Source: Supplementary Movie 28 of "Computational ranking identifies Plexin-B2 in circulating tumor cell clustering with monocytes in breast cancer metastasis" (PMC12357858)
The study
The authors ask whether the transmembrane protein Plexin-B2 (gene PLXNB2, also written PB2) affects how breast cancer cells associate with each other and with white blood cells, and how this relates to metastasis. They lower or remove the protein in cultured tumor cells and follow the cells by live imaging.

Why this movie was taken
It is the knockdown condition (a single siRNA against PLXNB2, siPB2-11) of a clustering assay for Supplementary Fig. S5a; Movie 27 is the matching non-targeting siRNA control. The cells are probably human triple-negative MDA-MB-231 cells, though the movie list does not name the line. In this assay 20,000 dissociated cells are put in a well of a PolyHema-coated 96-well plate, as a single-cell suspension, and imaged in an IncuCyte. Green is fluorescence of the tumor cells, probably the Luc2-eGFP (L2G) label; it does not report Plexin-B2 level. One panel, field 1.70 x 1.27 mm, scale bar 300 µm. No clock is printed and the frame interval is not stated; the assay was monitored for up to 24 h.

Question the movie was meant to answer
How are tumor cells treated with this PLXNB2 siRNA distributed over time in suspension, for comparison with control cells?

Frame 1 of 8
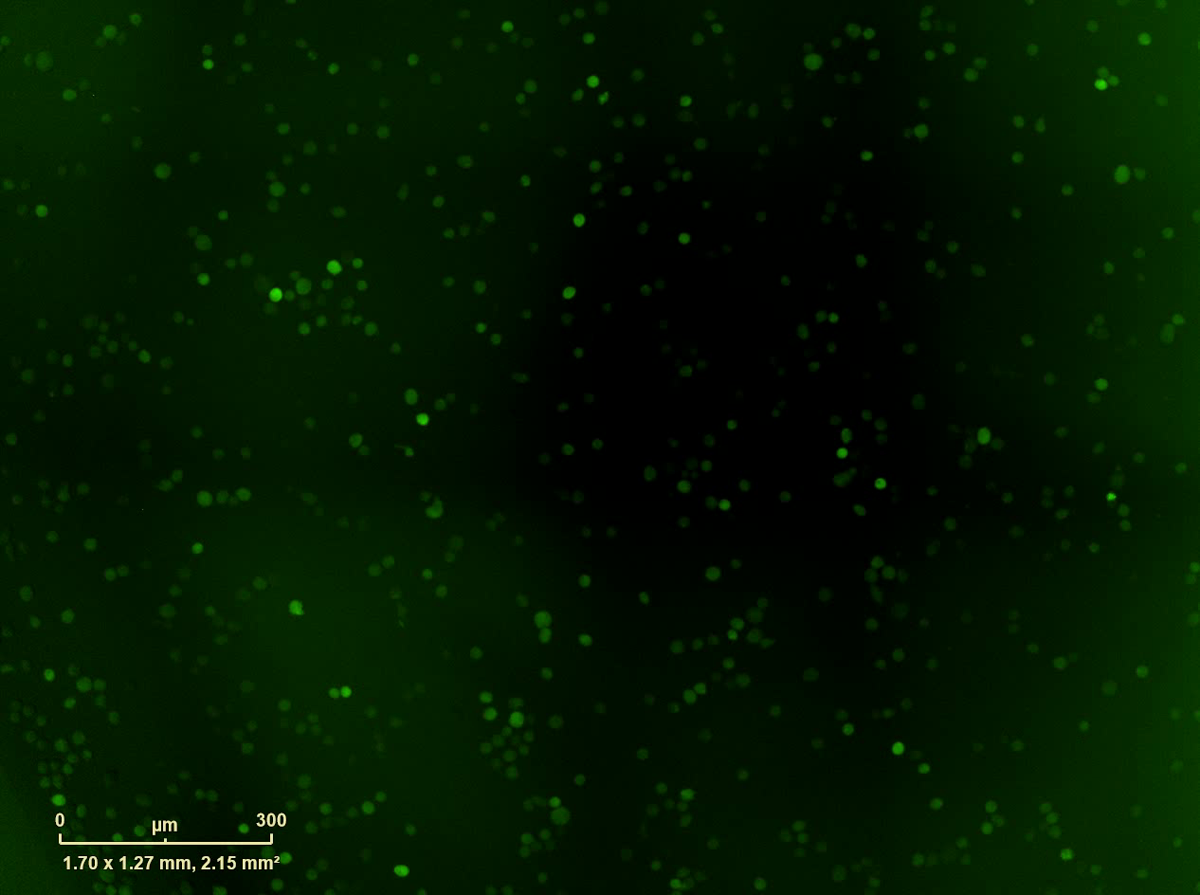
These are breast cancer cells, probably MDA-MB-231, held in suspension to mimic tumor cells that have lost their tissue anchorage, as in the bloodstream. PolyHema denies integrins a surface to grip, so the cells cannot spread and crawl as they would on plastic; lasting contacts must form between cells. They meet by settling, drifting with the fluid or extending protrusions, and stay together only if surface adhesion molecules engage and the cortical actin beneath them reinforces the contact. In other work, MDA-MB-231 cells have little E-cadherin, and aggregation relies partly on other proteins such as CD44. Plexin-B2 is a semaphorin receptor that acts through Rap and Rho GTPases, which tune adhesion and cortical tension, so its loss could plausibly weaken clustering. The siRNA tests this, although the knockdown itself cannot be seen here.

At the start, the population is largely dispersed: hundreds of rounded cells, roughly 15–20 µm across, lie singly, with some pairs and loose groups in which individual outlines remain distinct. Those neighbors may simply have settled together or separated incompletely, so proximity is not yet evidence of adhesion. Brightness differs between cells, probably reflecting reporter expression and focus rather than Plexin-B2. This is the baseline against which any later clustering must be judged.

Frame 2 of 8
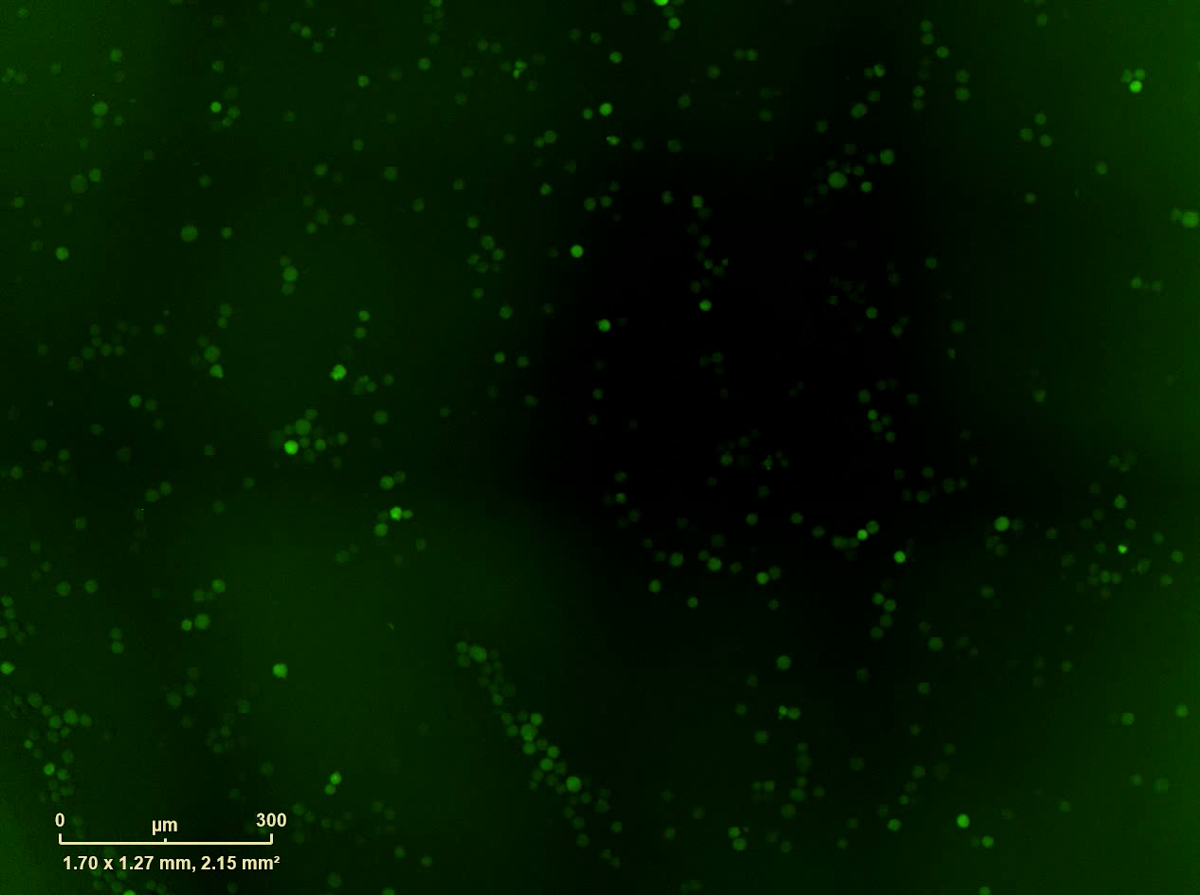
The knockdown cells are being brought together, but mostly by transport rather than by crawling. Recognizable neighborhoods of cells appear displaced by roughly 100–200 µm, often in similar directions, which suggests that fluid motion or sliding over the non-adhesive floor is carrying them. Because the displacements differ across the well, the cells converge in some places and leave emptier patches in others: scattered neighbors around one very bright cell now form a closer group, and a loose, roughly 350 µm file has formed in the lower part of the field.

Such encounters give surface receptors a chance to bind. Within these groups, however, most cells remain round, with separate outlines and visible gaps, so there is little sign of the flattened interfaces expected when adhesion and cortical actin pull cells into compact aggregates. Many singles and pairs persist. Cells treated to lower Plexin-B2 can therefore still meet; whether these contacts hold, or form as readily as in controls, is not yet known.

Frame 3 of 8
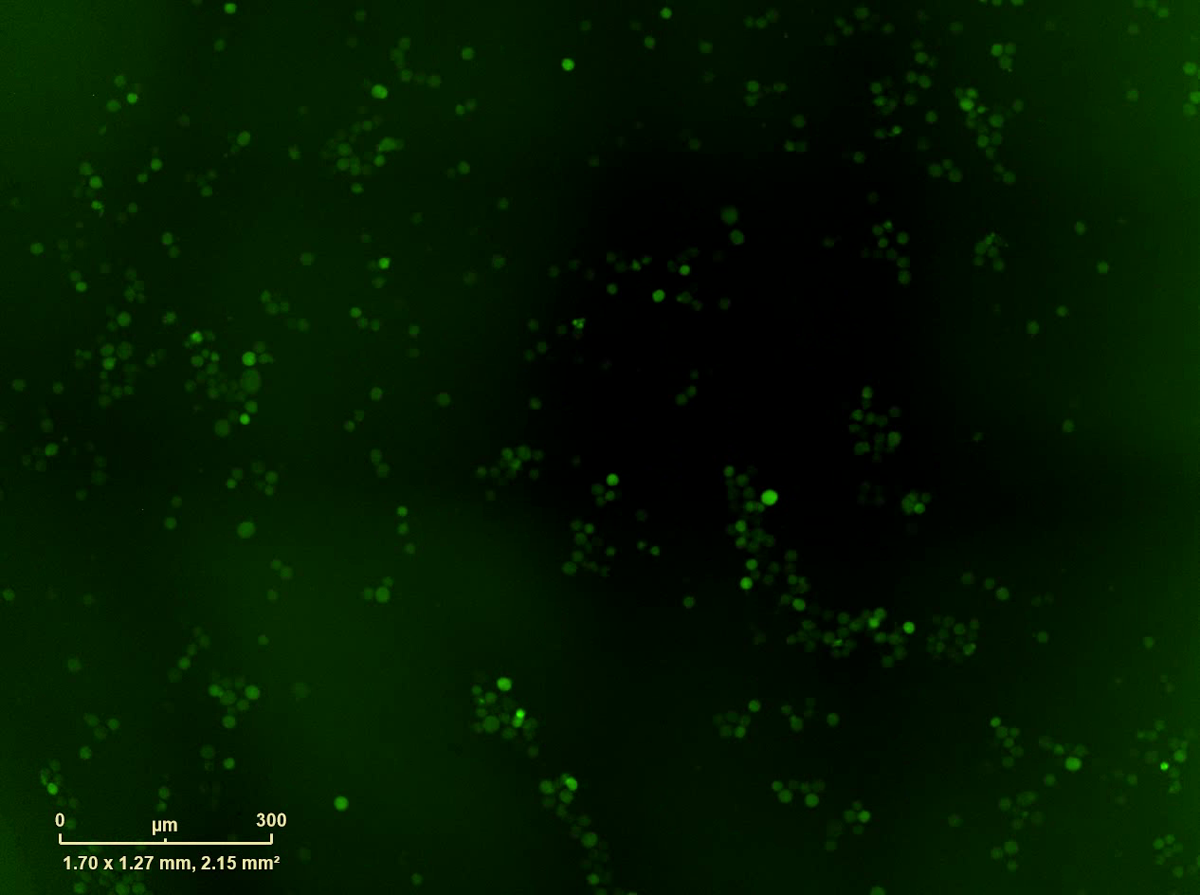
The knockdown cells are moving from a scattered population into many small, loose groups, so lowering Plexin-B2 has not prevented the first step of association. Fewer cells now lie alone, about a quarter compared with more than a third before. Somewhat over a third sit in patches of five or more, usually 5–20 cells, and the rest are in pairs, threes and fours. Cleared floor is opening between the patches, and cells below the center have gathered into a curved band over 400 µm long. The earlier file appears to have drawn into separate clumps, although individual cells cannot be followed securely across this interval.

Drift probably still supplies the encounters, but gathering into patches across the well suggests that some neighbors now hold on weakly, perhaps through CD44 or other remaining adhesion molecules. Pooling in shallow dips could look similar. Cells stay round, with distinct outlines and gaps, so contacts have not visibly expanded or compacted.

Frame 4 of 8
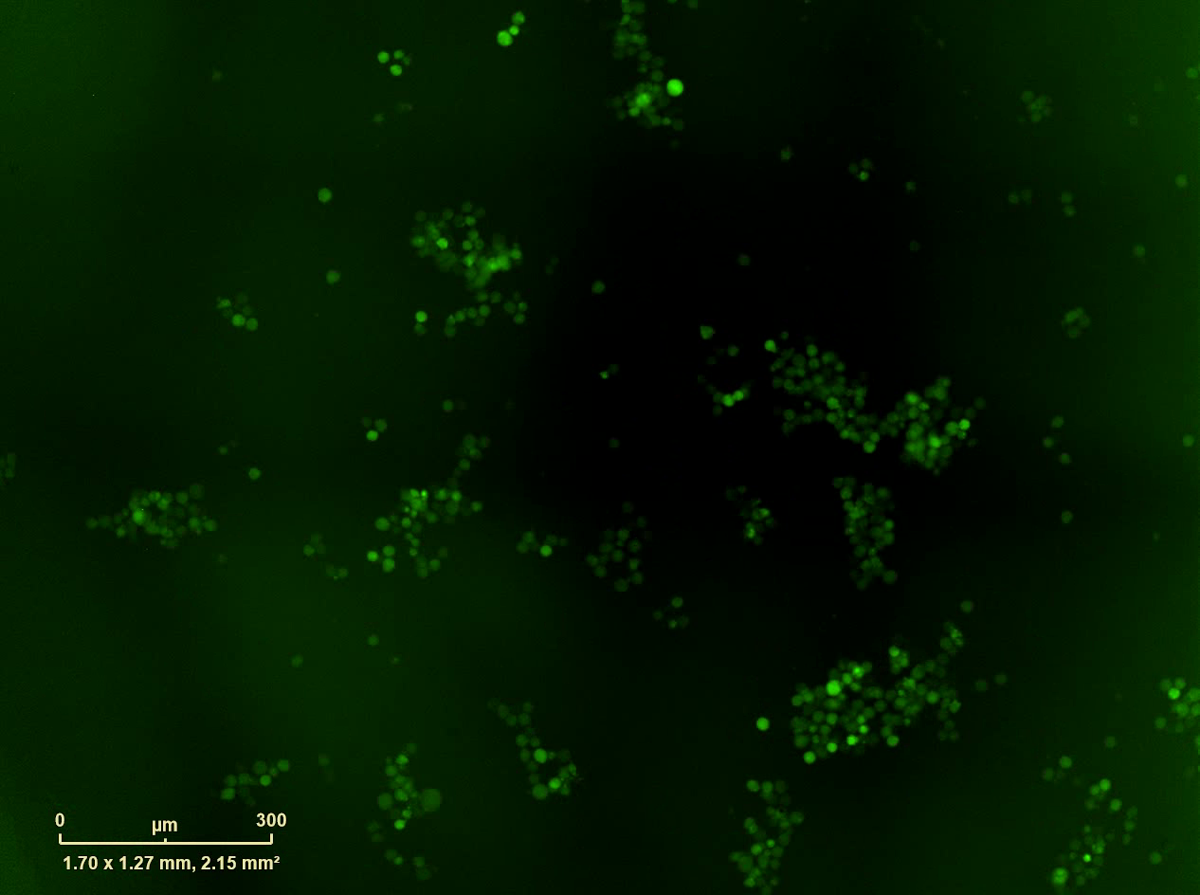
The knockdown cells now coalesce into much larger groups, probably because small patches drift into one another and stay joined. Patches of about 5–20 cells have given way to several sheets of dozens of cells, including one about 250 µm across and a two-lobed group joined by a narrow bridge of cells. Far fewer cells remain alone. Large groups now occupy places that were nearly empty, while parts of the earlier curved band have cleared. This weakens pooling in fixed dips as the explanation and favors some real adhesion, though shifting flow could still herd loosely touching cells.

Packing is tighter, and in the densest lobes cells overlap, perhaps stacked, but most remain round and individually visible along ragged edges. The cells therefore associate without yet rounding the aggregate up, as strong adhesion and cortical contraction would tend to do. Remaining Plexin-B2 or other adhesion molecules could support this; only the control can show whether clustering is reduced.

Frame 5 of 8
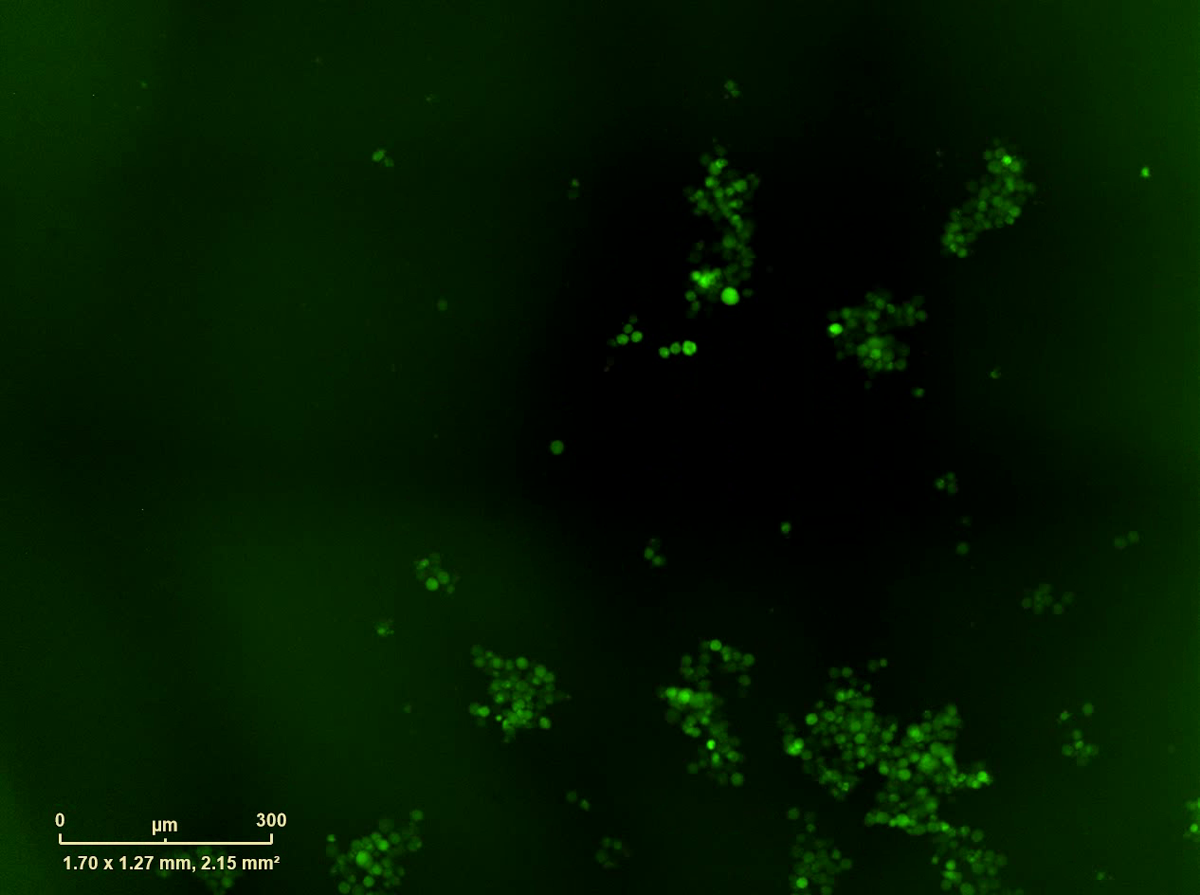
The knockdown cells now seem to hold together well enough to travel as groups. The cluster beside the unusually large, bright cell appears to be the one that lay at the upper edge before: this cell and its bright neighbors keep a similar arrangement after shifting roughly 300 µm and turning by about 50°. Crawling cells would not keep formation like that, so fluid probably carried a cohesive raft, which favors real if modest adhesion over flow merely herding separate cells. A second raft, with a row of bright cells along one side, probably also travelled, more than 700 µm, though that match is less certain. The other large clusters cannot be matched securely.

Collisions between rafts probably also build larger assemblies. Near the lower edge, dozens of cells form a multilobed mass about 300 µm across, its lobes joined by narrow necks. Cells overlap more in places, but most stay round, with gaps and ragged margins, so compaction remains weak. Much of the left side has emptied, probably because groups drifted out of view, so having fewer single cells here cannot be credited to clustering alone.

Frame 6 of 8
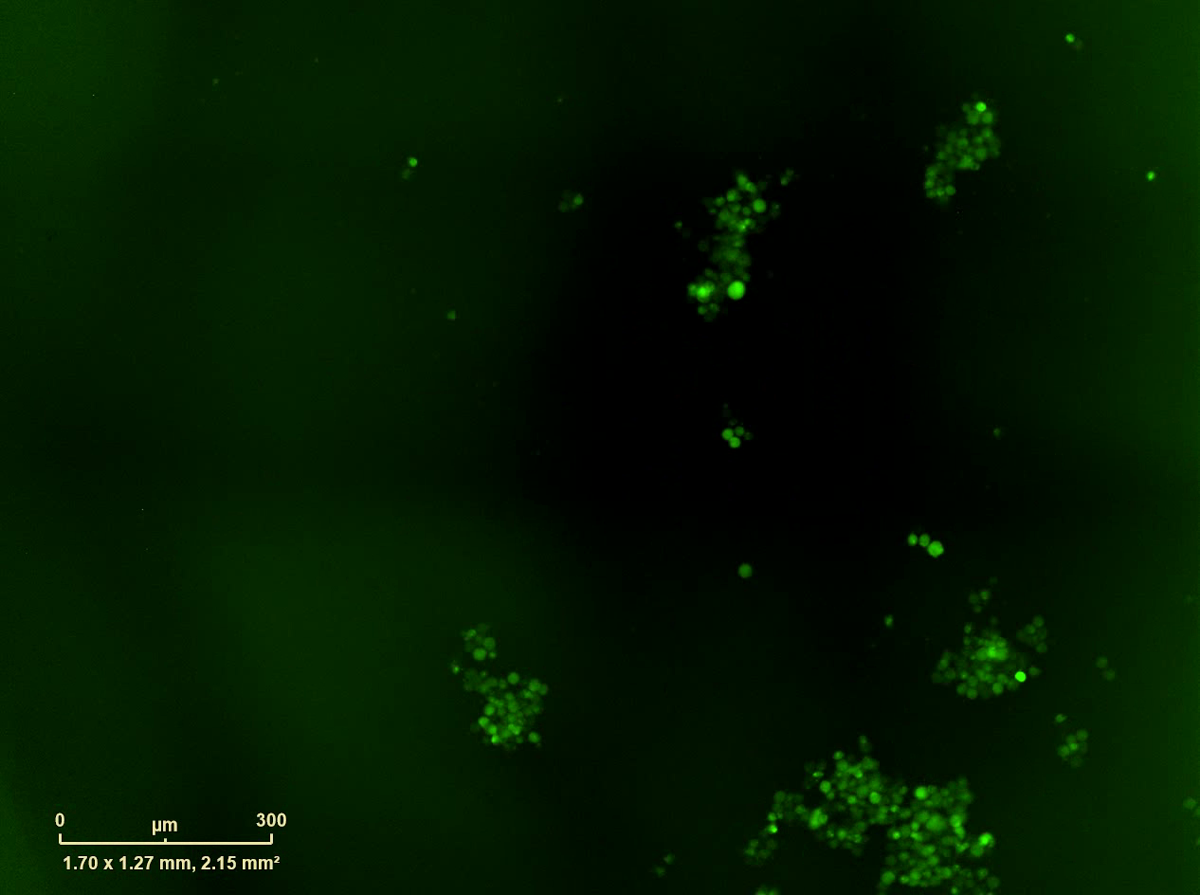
The knockdown cells now show their clearest sign of lasting contact: a raft of about 50 cells, last seen beside the raft that holds the unusually large bright cell, appears to have travelled roughly 500 µm and turned nearly halfway round while keeping its bright core, its marginal bright cell and its outline. A chain of three, two smaller cells and one large bright cell, likewise travelled roughly 450 µm without losing its order or spacing. Real adhesion explains this better than chance herding. A nearby foursome and a single cell moved the same way but less far, so fluid probably carried them all.

The raft with the large bright cell barely moved. It has become shorter and denser, with some internal gaps closed, as has the one nearest the upper edge; each covers about a tenth less area. Their total fluorescence did not fall, so cell loss is unlikely. Adhesion and cortical tension may be starting to compact them, though folding or stacking could look similar. Cells remain round and margins ragged, so compaction is still partial.

To the lower left, a small patch now abuts a larger one, probably an early merger. The multilobed mass keeps its internal pattern of bright cells as it shifts about 90 µm, its lower part out of view; its missing neighbor may have merged or left.

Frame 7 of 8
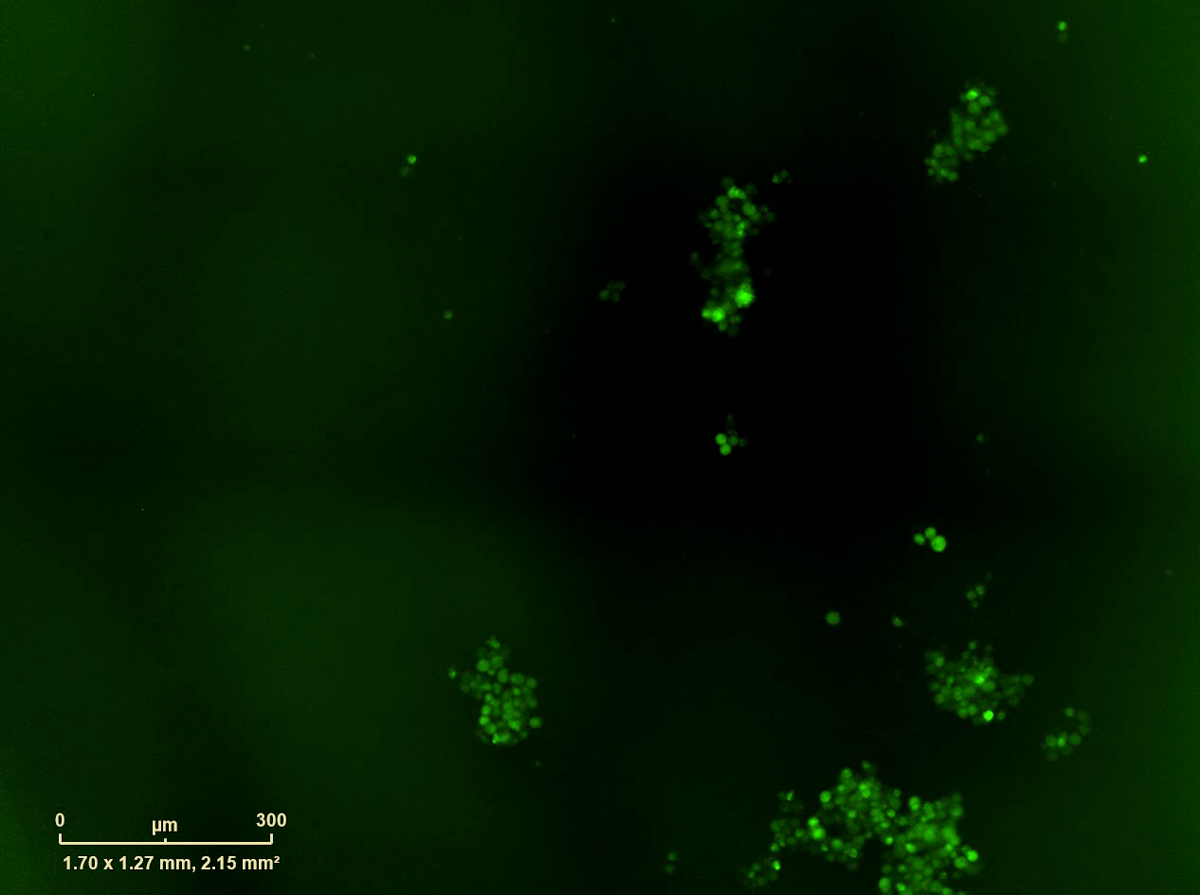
The knockdown cells now add small groups to larger ones and rearrange within them. At lower left, the small patch that abutted its larger neighbor has been drawn in with the gap closed, supporting the suspected merger; it still stands out as a knob on the joined cluster. The raft that travelled farthest, marked by a very bright cell at its margin, has turned by about 30° while holding together, and a satellite group turned with it and now touches its side. Fluid probably supplied both the turning and the contact.

The three-cell chain has folded into a bent trio without separating, from an angle of about 150° at the middle cell to about 100°. Its contacts therefore hold yet let cells pivot, either under flow or as cortical tension draws the ends together. By contrast, a single cell travelled about 140 µm and remains alone.

The unusually large cell, in the other raft, now looks lumpy; an overlapping neighbor is the likeliest reason, with defocus or membrane blebbing also possible. The multilobed mass barely moved, about 20 µm, and keeps its internal pattern. Its persistent neck and clefts show that joining still outpaces compaction.

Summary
These tumor cells, denied a surface to grip, associate in steps: fluid brings them together, surface adhesion holds some contacts, and groups then collide and join. No clock is available, so frames give only the order within an assay monitored for up to 24 h; the last frame repeats frame 7. In frame 1, hundreds of round cells lie mostly alone or in loose neighborhoods. By frame 3 about a quarter remain alone and many small patches have formed, and by frame 4 there are several sheets of dozens, the largest about 100 cells. From frame 5 whole rafts apparently travel intact, one of about 50 cells for roughly 500 µm between frames 5 and 6, which favors real adhesion over chance herding. In frames 6–7 a three-cell chain bends without separating, a small patch and a satellite group join larger neighbors, and the multilobed mass persists. Compaction lags behind joining: some rafts become denser, but cells stay mostly round, with ragged edges and persistent necks. CD44, which promotes clustering of these cells in other work [PMC8120216], or remaining Plexin-B2 could support these contacts; neither is visible here.

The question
Cells treated with this siRNA go from dispersed singles (frame 1) to small patches (frame 3), large loose sheets (frame 4), and a few multicellular clusters with scattered small groups and singles (frames 6–7). Clustering is therefore not abolished. In the control, Movie 27, cells also start dispersed but build larger sheets: by its frame 7 the largest whole one covers about 80,000–95,000 µm², roughly 400 cells, whereas the largest group here covers about 30,000 µm², although the image edge cuts it. The knockdown field did not start with fewer cells, so the comparison fits a reduction in cluster size rather than a failure to associate. Another control and knockdown pair from the study (Movies 3 and 4) points the same way. Each movie is one field, however, and groups drift in and out, so these differences, the fall in singles and the emptied left side are weak measures of adhesion. Knockdown level is unmeasured here. Whole-well quantification and replicates would be needed.

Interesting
1. Clusters join faster than they round up (frames 4–7). Control sheets are also ragged and keep internal holes, so this is probably normal for these cells rather than a knockdown effect. In stem cells, however, losing Plexin-B2 reduced aggregate compaction [PMC8517024], so a subtler effect is possible. Compare size-matched clusters over time with control and siRNA-resistant rescue, image junctional actin and phospho-myosin, and inhibit myosin.

2. A three-cell chain folds into a bent trio while staying joined (frames 6–7). Contacts may be strong enough to hold yet able to pivot, with flow or tension doing the folding. I am fairly sure it is the same trio, because the order of its cells is kept from frame 5. Image it more often, apply defined shear and block CD44.

3. A few cells are unusually large, over 20 µm against a typical 16 µm, including one that appears to stay within a raft from frame 4 to 7 and looks lumpy in frame 7. They could be polyploid, fused or swollen, or overlapping cells. Early frames here hold more such cells than the control field (6–10 against 1–4), but with so few cells and possible focus differences any link to knockdown is speculative. Test with DNA and membrane dyes, confocal imaging, a death marker, and counts in replicate wells.

